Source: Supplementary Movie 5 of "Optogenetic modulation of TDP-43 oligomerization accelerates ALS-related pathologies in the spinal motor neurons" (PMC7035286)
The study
The authors built opTDP-43z, a light-responsive version of the ALS-linked protein TDP-43, and study it in living zebrafish. It is zebrafish TDP-43 placed between the red fluorescent protein mRFP1 and CRY2olig, a plant cryptochrome module that oligomerizes in blue light.

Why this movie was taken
It tests the tool in neurons. It is a dorsal view of the spinal cord at segments 14-17 of a live, agarose-embedded quadruple transgenic embryo (Tg[SAIG213A] Tg[mnr2b-hs:Gal4] Tg[UAS:opTDP-43z] Tg[UAS:EGFP]), starting at about 28 h post-fertilization. The two Gal4 drivers target spinal motor neurons and Rohon-Beard sensory cells. Two grayscale panels: left, EGFP, marking the expressing cells; right, opTDP-43z. The panels were registered independently, so their planes do not match completely. Blue light was given by confocal scanning with a 473 nm laser. The printed clock runs from 0 to 270 min; the blue dot presumably marks illumination. No scale bar is visible in the frames supplied.

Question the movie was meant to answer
How does the opTDP-43z signal within these cells behave over time under blue light, if it changes at all?

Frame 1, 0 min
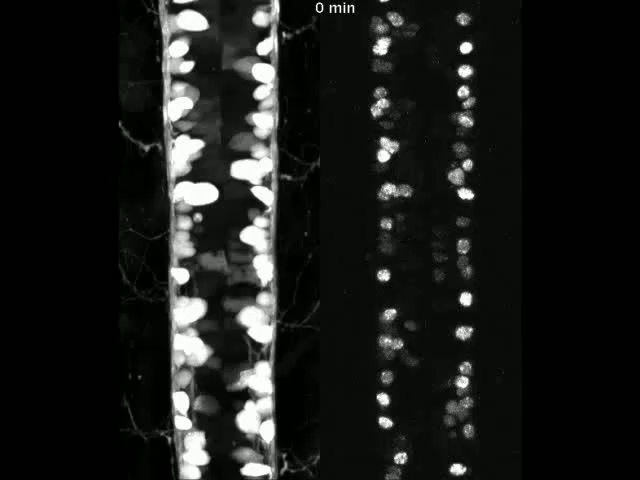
Two columns of Gal4-expressing neurons flank the midline of the spinal cord, a mix of Rohon-Beard sensory cells and motor neurons that this dorsal view cannot sort cell by cell. EGFP fills their cytoplasm, showing plump somata, axons bundled into a longitudinal tract along each lateral edge of the cord, and fine branches outside it. Those branches are probably Rohon-Beard arbors in the skin, perhaps with some motor axons.

These neurons also carry opTDP-43z. TDP-43 is an RNA-binding protein that regulates splicing and RNA stability; it shuttles between compartments but normally resides mostly in the nucleus, whereas in ALS it is depleted from nuclei and aggregates in the cytoplasm. Blue light drives CRY2olig modules to bind one another, so the experiment asks whether forced oligomerization changes where the protein sits and whether it clusters.

At time zero, opTDP-43z occupies compact, rounded bodies smaller than the EGFP-filled somata, and the axon tracts show no detectable signal, so the protein appears predominantly nuclear. Its mottled texture probably reflects uneven distribution inside nuclei, possibly excluding nucleoli, although early light-induced clustering cannot be ruled out. Levels differ widely between cells, as expected of Gal4/UAS expression, and this may matter because oligomerization depends on concentration.

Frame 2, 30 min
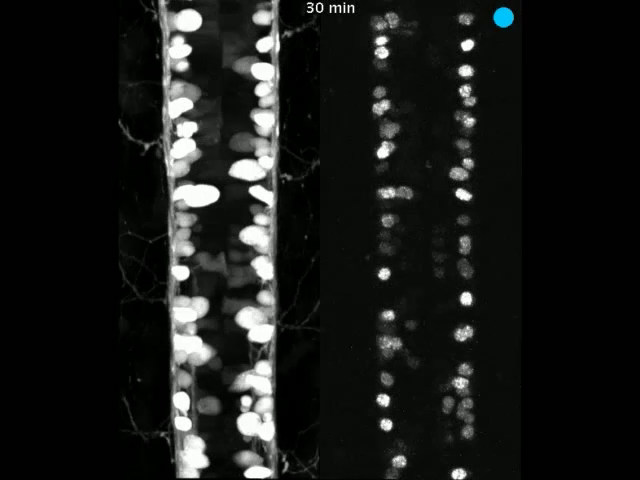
After up to 30 minutes of illumination, opTDP-43z remains predominantly nuclear. It still fills compact, mottled bodies that have not widened, with no new cytoplasmic signal, extranuclear foci or labelling of the axon tracts. In a companion movie, CRY2olig carrying only mRFP1 already forms bright clusters in zebrafish motor neurons and their axons by 10 minutes, so the module works in these cells and the lag belongs to TDP-43. Small oligomers may be forming below the resolution here, while binding to nuclear RNA and continued import probably help hold opTDP-43z in the nucleus.

The neurons keep their axon tracts and peripheral branches. A crowded group on one side now resolves into separate cells, including a lobed one; tissue growth, rearrangement or a change in sampled depth could explain this, and one lobed soma is not evidence of toxicity. Across the cord, a small, bright EGFP-filled sphere with a smaller one attached now stands apart from a large soma, with a matching opTDP-43z body. It is too small for an intact neuron beside these somata, so it may be a fragment of a dying cell.

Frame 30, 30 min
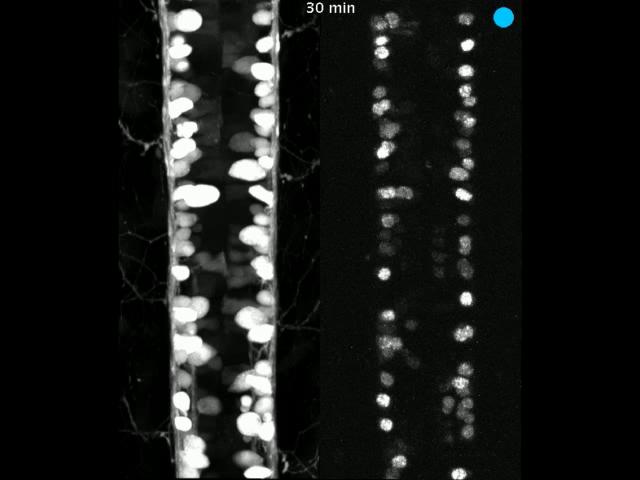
The neurons show no change because no biological time has passed: the clock still reads 30 min, and every soma, nucleus and peripheral branch stays in place. This is the same time point held on screen, so it is not evidence that opTDP-43z remains stable under further illumination. The protein is still confined mainly to compact nuclei, with axon tracts that show no detectable signal.

The grain inside some nuclei looks slightly crisper, but that comes from video compression and should not be read as opTDP-43z starting to cluster. The 30 min interpretation therefore stands as before, neither strengthened nor weakened. Whether continued CRY2olig binding eventually overcomes nuclear retention can only be judged once the clock advances.

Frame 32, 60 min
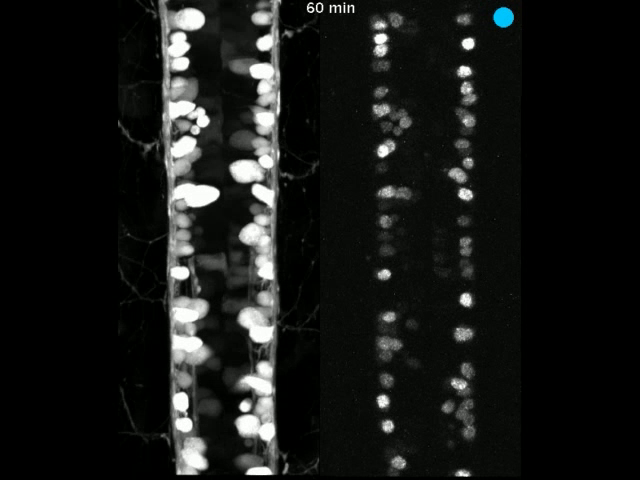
One neuron has broken apart. The lobed soma seen at 30 min is replaced by a cluster of small, smooth, EGFP-filled spheres just medial to its former position, and matching opTDP-43z-positive bodies appear there. Blebbing followed by splitting within 30 minutes strongly suggests apoptosis, in which actomyosin contraction and caspase activity divide a cell into membrane-bound fragments. I earlier attributed the lobing to tissue rearrangement; it was probably early blebbing.

The opTDP-43z in those bodies is therefore best read as protein parcelled into cell debris, not light-induced cytoplasmic aggregates. A single death cannot be pinned on opTDP-43z: neurons, including Rohon-Beard cells, die naturally during zebrafish development, and overexpression or phototoxicity could also contribute.

In the surviving neurons, opTDP-43z remains in compact nuclei, with no clear cytoplasmic foci or axonal signal. After an hour, nuclear retention still seems to outweigh any redistribution caused by CRY2olig binding.

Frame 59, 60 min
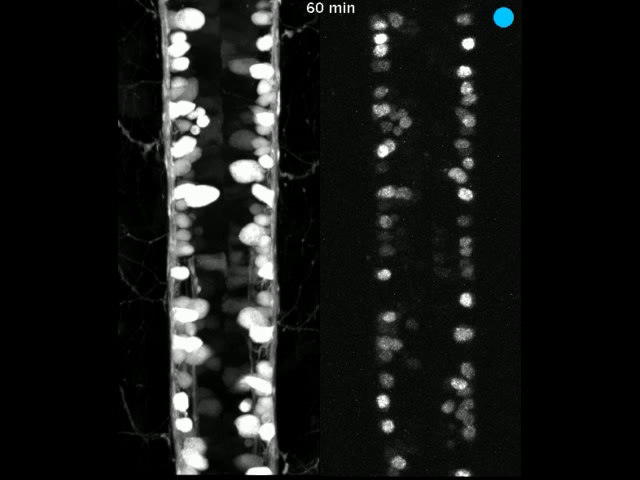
The neurons have no new behaviour to report, because the clock still reads 60 min and every soma, opTDP-43z-positive nucleus and peripheral branch holds its place. This is the same time point, so the unchanged nuclear signal is not evidence that opTDP-43z resists further illumination.

The fragments of the presumed dying neuron also stay exactly where they were, which says nothing about whether the cell has finished breaking up. The apoptosis reading can be tested at later times: in zebrafish embryos, apoptotic neurons are usually engulfed by phagocytes within hours, so these EGFP- and opTDP-43z-positive spheres should shrink, move or vanish. Clusters forming inside a living neuron would instead appear as opTDP-43z foci within an intact EGFP-filled soma, and no clear example is visible yet.

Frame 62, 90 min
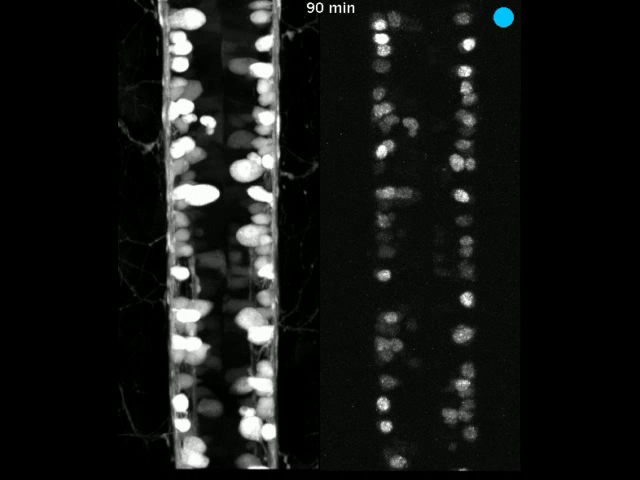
The presumed dying neuron's debris is being dispersed. Its EGFP-filled fragments have separated: a small group remains beside the neighbouring soma, while a curved body with an attached sphere now lies closer to the midline, with a matching opTDP-43z-positive shape. Intact sister somata stay put, so this supports cell breakup over clusters forming inside a living neuron. Phagocytes probably carry or engulf such pieces, but none is labelled here, and passive displacement by neighbours is possible. The fragments stay bright, so clearance is incomplete.

Across the cord, a large soma, probably a Rohon-Beard cell, looks rounder, with small EGFP-positive bodies now resolved beside it. The nearby opTDP-43z body has shifted along the cord. Nuclear movement, a neighbouring cell or a second fragmentation could explain this; the imperfectly matched panels cannot decide.

In most neurons, opTDP-43z still occupies compact, mottled nuclei without clear cytoplasmic foci or axonal signal. After 90 minutes, light has produced no evident general redistribution, though submicroscopic oligomers remain possible.

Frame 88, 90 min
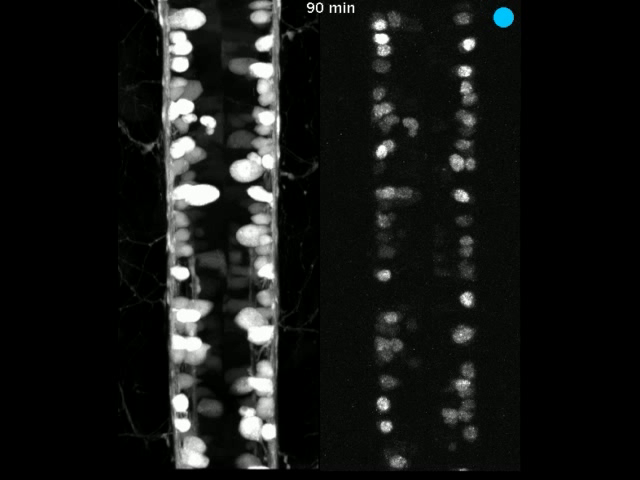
The neurons have not moved on biologically: the clock still reads 90 min, and every soma, axon tract and opTDP-43z-positive nucleus holds its place, as do the fragments of the presumed dying cell. This is the same time point, so it says nothing about whether opTDP-43z stays nuclear under further light or how fast debris is cleared.

The open questions therefore carry over. If the small bodies beside the large, probable Rohon-Beard soma are the start of a second breakup, that soma should fragment by later time points; if they belong to a neighbour, it should stay whole. If CRY2olig binding eventually outcompetes nuclear retention, many intact neurons should lose nuclear opTDP-43z or gain foci in their EGFP-filled cytoplasm, probably at different times given their unequal expression.

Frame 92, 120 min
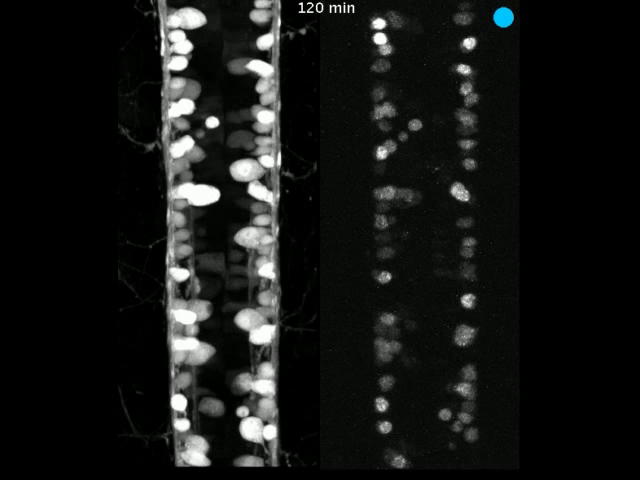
Some neurons begin to lose tight nuclear confinement of opTDP-43z. In a few, the signal is dimmer at its peak and spread over a wider area, and in the very bright mid-cord soma a weak tail now reaches from the medial nucleus toward the tip of the EGFP-filled cell. This fits protein starting to accumulate in cytoplasm, although dimming alone could be bleaching and crowding blurs some borders. The change is small, about 10% across the two columns; most isolated nuclei stay compact, and no clear foci or axonal signal appear.

The first dying neuron has been reduced to two rounded remnants. The curved EGFP-filled fragment near the midline is now one smooth sphere, with a smaller, dimmer one nearby, and both have matching opTDP-43z bodies. This fits apoptotic debris rounding up and being cleared, probably by unlabelled phagocytes.

The large, probable Rohon-Beard soma stays whole while the small bodies beside it leave that spot; the opTDP-43z body now lies against the next neuron's nucleus, so it was a separate cell or debris. Farther along the same column, the small sphere present since 30 min beside another large soma is round again, with smaller opTDP-43z bodies nearby, probably more debris.

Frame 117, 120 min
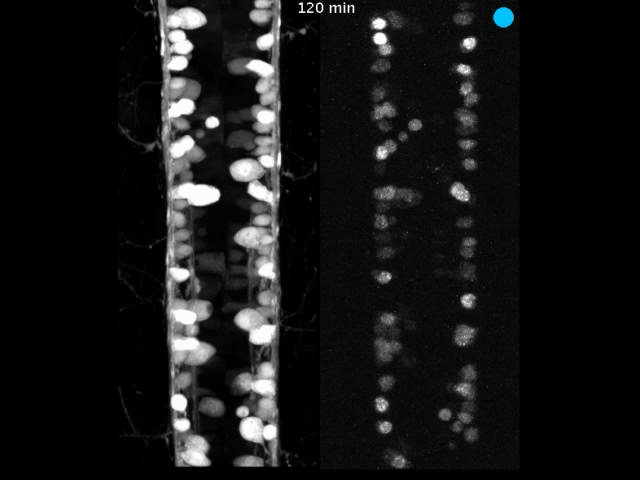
The neurons have done nothing new, because the clock still reads 120 min and every soma, opTDP-43z profile and rounded remnant keeps its place. This is the same time point, so it tells us nothing more about the early spread of opTDP-43z or the clearance of debris.

The spread itself can be tested. If opTDP-43z is building up in cytoplasm, it should strengthen and extend through the EGFP-filled soma as that cell's nuclear signal falls, and more cells should follow. If the wider profiles are dim neighbouring nuclei or out-of-focus light, they should stay weak and shift independently of the nucleus beside them. Bleaching would dim each nucleus without widening it.

The large, very bright EGFP-filled soma near mid-cord overlaps only modest opTDP-43z signal. The two UAS transgenes may therefore be expressed unequally within a cell, so EGFP brightness is a poor guide to which neurons might respond first.

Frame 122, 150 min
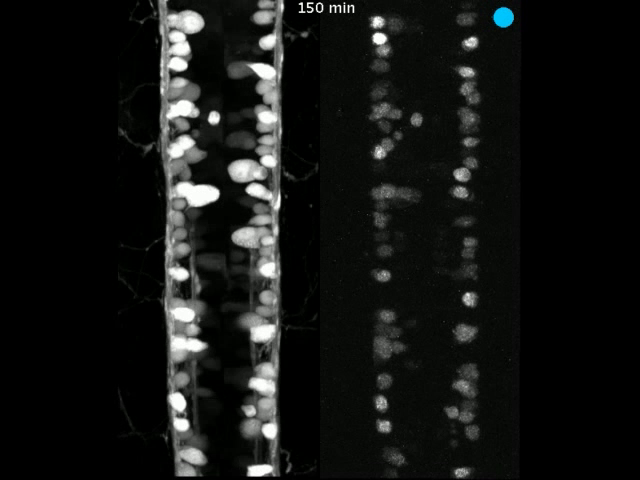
OpTDP-43z is spreading beyond its compact nuclear profiles in a growing share of neurons. After 150 minutes its signal covers roughly a fifth more area across the two columns, and in the crowded lateral groups separate bright nuclei merge into broad, soft-edged patches. Many isolated small neurons still hold narrow nuclei, so the response is uneven. No discrete foci form and axon tracts show no detectable signal, so the spread is diffuse, as expected if import is hindered or protein is trapped in cytoplasm.

Several large medial somata, probably dorsal Rohon-Beard cells, dim or vanish together in one half of the cord, without debris. Sampling depth probably shifted there, so this is not mass death. Changed depth could add some blur, but EGFP covers less area at this time, the opposite of opTDP-43z.

One opTDP-43z body separates from its neighbour and now sits beside the large probable Rohon-Beard soma, where an EGFP-filled body also reappears; that soma remains whole. The midline remnant of the first dying neuron has become oval, and a second fragment begins to show beside its sister soma. The small body at the other debris site is now angular and its smallest opTDP-43z companions are fainter.

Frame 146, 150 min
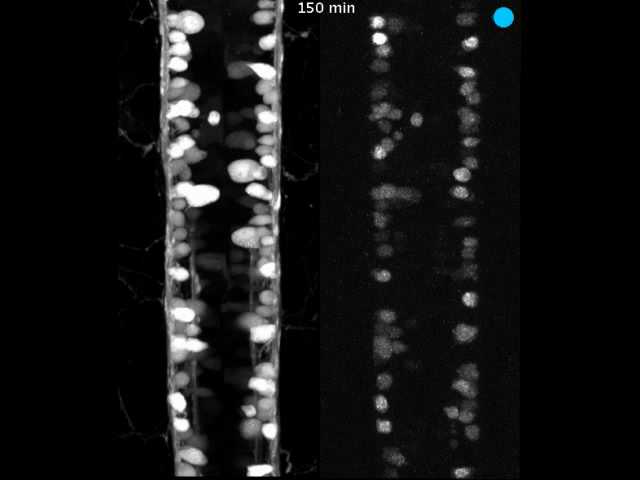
The neurons have done nothing new, because the clock still reads 150 min and every soma, opTDP-43z profile and piece of debris holds its place. This is the same time point, so it adds nothing on opTDP-43z spread or debris clearance.

One site deserves watching. At the very bright EGFP-filled soma near mid-cord, opTDP-43z forms an elongated band. Two cells contribute, because at the start two compact nuclei stood side by side here, a lateral and a medial one. What is new is the weak signal that extends past the medial nucleus toward the tip of the bright soma, where none was detectable at first. If opTDP-43z is leaving that nucleus or failing to enter it, the tail should keep filling the soma and even out, or break into foci; if only the nuclei have shifted, compact bodies should return. EGFP is too bright here to show a nuclear border, so the location of the tail is still inferred.

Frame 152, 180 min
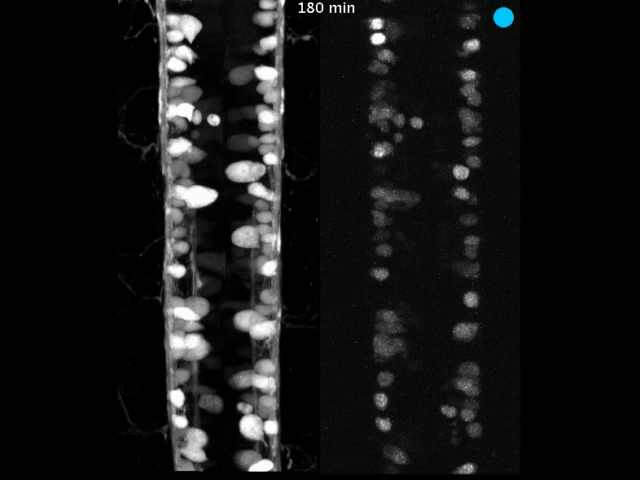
Diffuse spread of opTDP-43z is now clear in the very bright mid-cord soma. The medial profile covers about 1.6 times its starting area, has lost more than half its peak brightness, and tapers to the same medial tip as the EGFP-filled cell, which has not moved. Across the two columns the signal covers roughly a quarter more area than at the start, and crowded lateral groups show broad patches where separate nuclei stood. CRY2olig binding may hinder nuclear import or trap newly made protein in cytoplasm. No separate foci form and axon tracts show no detectable signal, so this looks like mislocalization without visible aggregation. Other neurons keep narrow profiles.

The large medial somata that had dimmed are visible again and intact, supporting a depth shift rather than death. The opTDP-43z spread does not reverse with their return, so depth alone does not explain it.

The midline remnant is now a round body with a dark, vacuole-like centre, and another fragment has separated from the sister soma beside it. The angular body across the cord has become two-lobed, consistent with continuing debris fragmentation.

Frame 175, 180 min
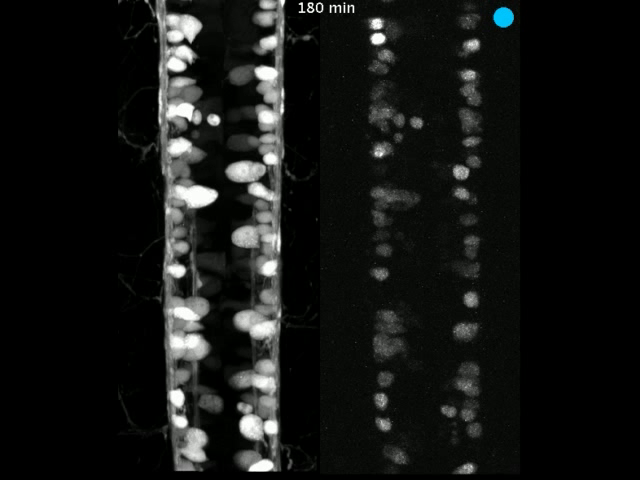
The neurons have done nothing new, because the clock still reads 180 min and every soma, opTDP-43z profile and piece of debris holds its place. The diffuse spread in the very bright mid-cord soma and in the crowded lateral groups therefore gains no support from this hold; it must persist or extend at a later time.

The neurons also differ in how well they can answer the question. Several large medial EGFP-filled somata, probably Rohon-Beard cells, show little or no opTDP-43z at the matching position, whereas many smaller lateral neurons have clear signal. Unequal or silenced UAS expression could explain this, as could the imperfectly matched planes. If those large cells really carry little opTDP-43z, their intact shape says little about its toxicity, and the lateral neurons are the ones in which loss of nuclear signal, soma-wide filling or new foci would be informative.

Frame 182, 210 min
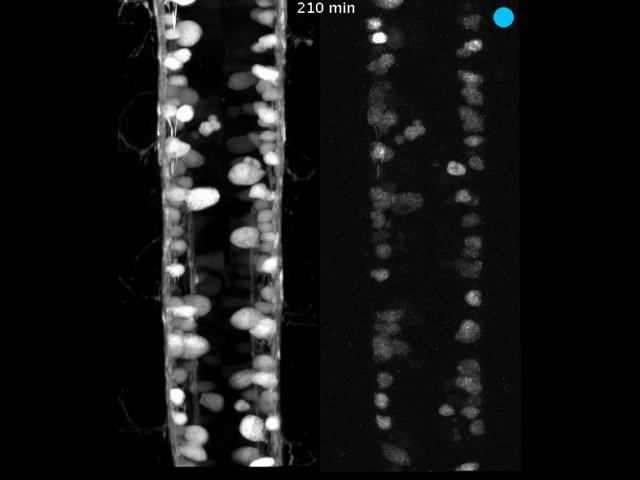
OpTDP-43z now fills the medial mid-cord soma. Its weak, even signal covers about twice its starting area and matches the EGFP-filled cell in outline and extent, which is hard to explain by a nucleus that was compact at the start. The lateral neighbour is clearly a separate cell. Across the two columns the signal covers 30-40% more area than at the start, and many profiles are broader, dimmer and angular like the somata around them. No foci are visible, so the protein appears to disperse rather than aggregate; the narrowest nuclei show that the response remains unequal. Thin streaks beside one column appear in both panels and probably come from motion or registration, so they are not evidence of axonal opTDP-43z.

Debris keeps changing. The midline remnant is now a cluster of small spheres with matching opTDP-43z lobes, and the fragment beside the sister soma has left its place, probably joining it. The dimmest sphere stays put, its EGFP faint and its opTDP-43z still visible. A lobed body protrudes beside the large probable Rohon-Beard soma, which stays whole. Near the first death, a very bright angular soma has rounded up, possibly early distress.

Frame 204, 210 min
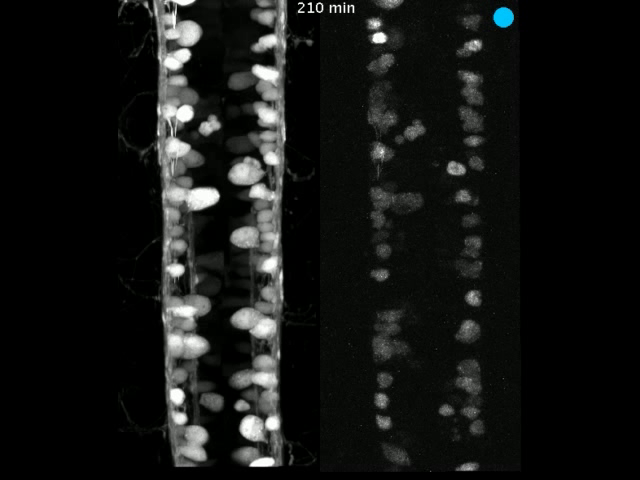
The neurons have done nothing new, because the clock still reads 210 min and every soma, opTDP-43z-positive nucleus and cluster of debris holds its place. The weak, even signal across the bright medial mid-cord soma therefore gains no support as cytoplasmic opTDP-43z, and the recently rounded soma near the first death has not gone further towards breakup.

The large probable Rohon-Beard soma can be read better here. If the midline debris is used to align the two panels, the bright opTDP-43z oval falls on the small lobed body protruding from its edge, and the soma itself has little detectable signal. The body is therefore probably a separate opTDP-43z-rich cell or fragment, so the soma's integrity says little about opTDP-43z toxicity. By the same alignment, the medial mid-cord signal matches its EGFP-filled soma closely in position and extent, so that cell remains the best place to look for diffuse spread or later foci.

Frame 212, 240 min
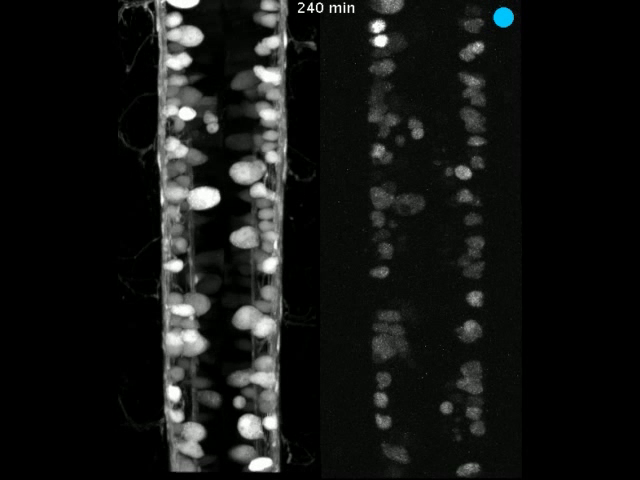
After four hours opTDP-43z has left its compact profiles in many neurons. The signal covers about 40-45% more area than at the start, and several lateral profiles now follow the tapered outline of their EGFP-filled somata. The medial mid-cord neuron is the clearest case: weak signal spans almost the whole soma around a dark patch, which could be a depleted nucleus surrounded by cytoplasmic protein. No discrete foci form in intact somata, and axon tracts show no detectable signal. The brightest opTDP-43z pair near one end of the cord and some weaker cells stay compact.

Debris keeps remodelling. The midline cluster is reduced to about two joined bodies, both carrying opTDP-43z, and the body at the other debris site has rounded up. The opTDP-43z-rich body beside the large probable Rohon-Beard soma has moved to its lateral edge, leaving a small positive satellite, while the soma stays whole. Fragmentation and phagocyte transport are both plausible.

The bright soma I flagged as possibly distressed is now lens-shaped and intact, so that warning weakens. The thin streaks have vanished, supporting a motion or registration artefact.

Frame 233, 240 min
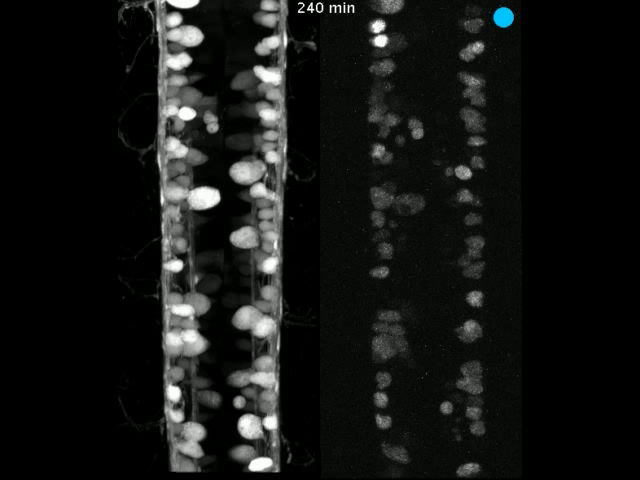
The neurons have done nothing new, because the clock still reads 240 min and every soma, opTDP-43z profile and piece of debris holds its place. This adds nothing on how opTDP-43z responds to further light.

The expression levels do bear on why the response is unequal. CRY2olig oligomerization should be favoured where the protein is concentrated, yet the two neurons with the brightest opTDP-43z, near one end of the cord, keep it in compact bodies, although their signal is too bright to show small internal clusters or weak leakage. At least one weakly expressing lateral neuron also stays compact and has not dimmed, while other neurons that began weak, intermediate or bright now show broad profiles. Starting brightness alone therefore does not predict which neurons spread the protein. Cell type, maturity or nuclear import capacity may matter more, and in this projection no marker separates motor neurons from Rohon-Beard cells.

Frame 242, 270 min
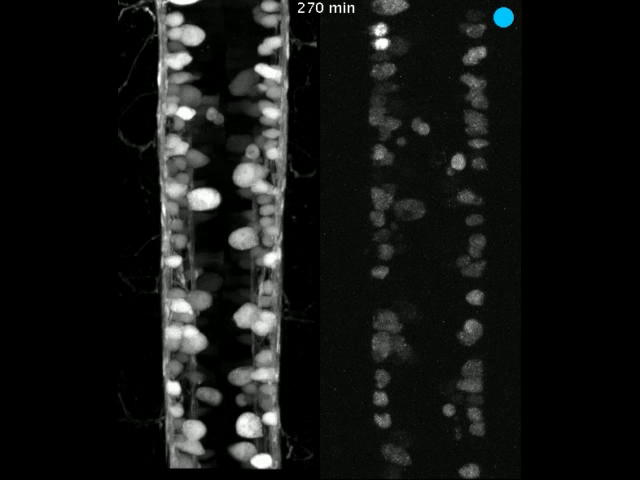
After 270 minutes of blue light, many neurons no longer confine opTDP-43z to a compact nucleus. The signal covers roughly half as much area again as at the start, and even isolated profiles that long stayed narrow are wider and dimmer. The medial mid-cord neuron carries weak signal across its whole soma around a darker patch, about 2.5 times the original area. A minority, including the brightest pair, stay compact. Intact somata form no convincing foci and axon tracts show no detectable signal, so the response is dispersal rather than visible aggregation. Bleaching may dim the cells, but it would not widen the profiles, and opTDP-43z in debris has kept most of its brightness.

In the midline pair and in the sphere across the cord, EGFP falls further than in intact somata, while opTDP-43z stays visible. Phagosome acidification may explain this, since acid quenches EGFP more than mRFP1, although depth could contribute. The opTDP-43z-rich body has moved clear of the large probable Rohon-Beard soma, which stays whole, confirming they are separate. Its EGFP now forms a rim around a dim centre, perhaps a condensed nucleus or vacuole.

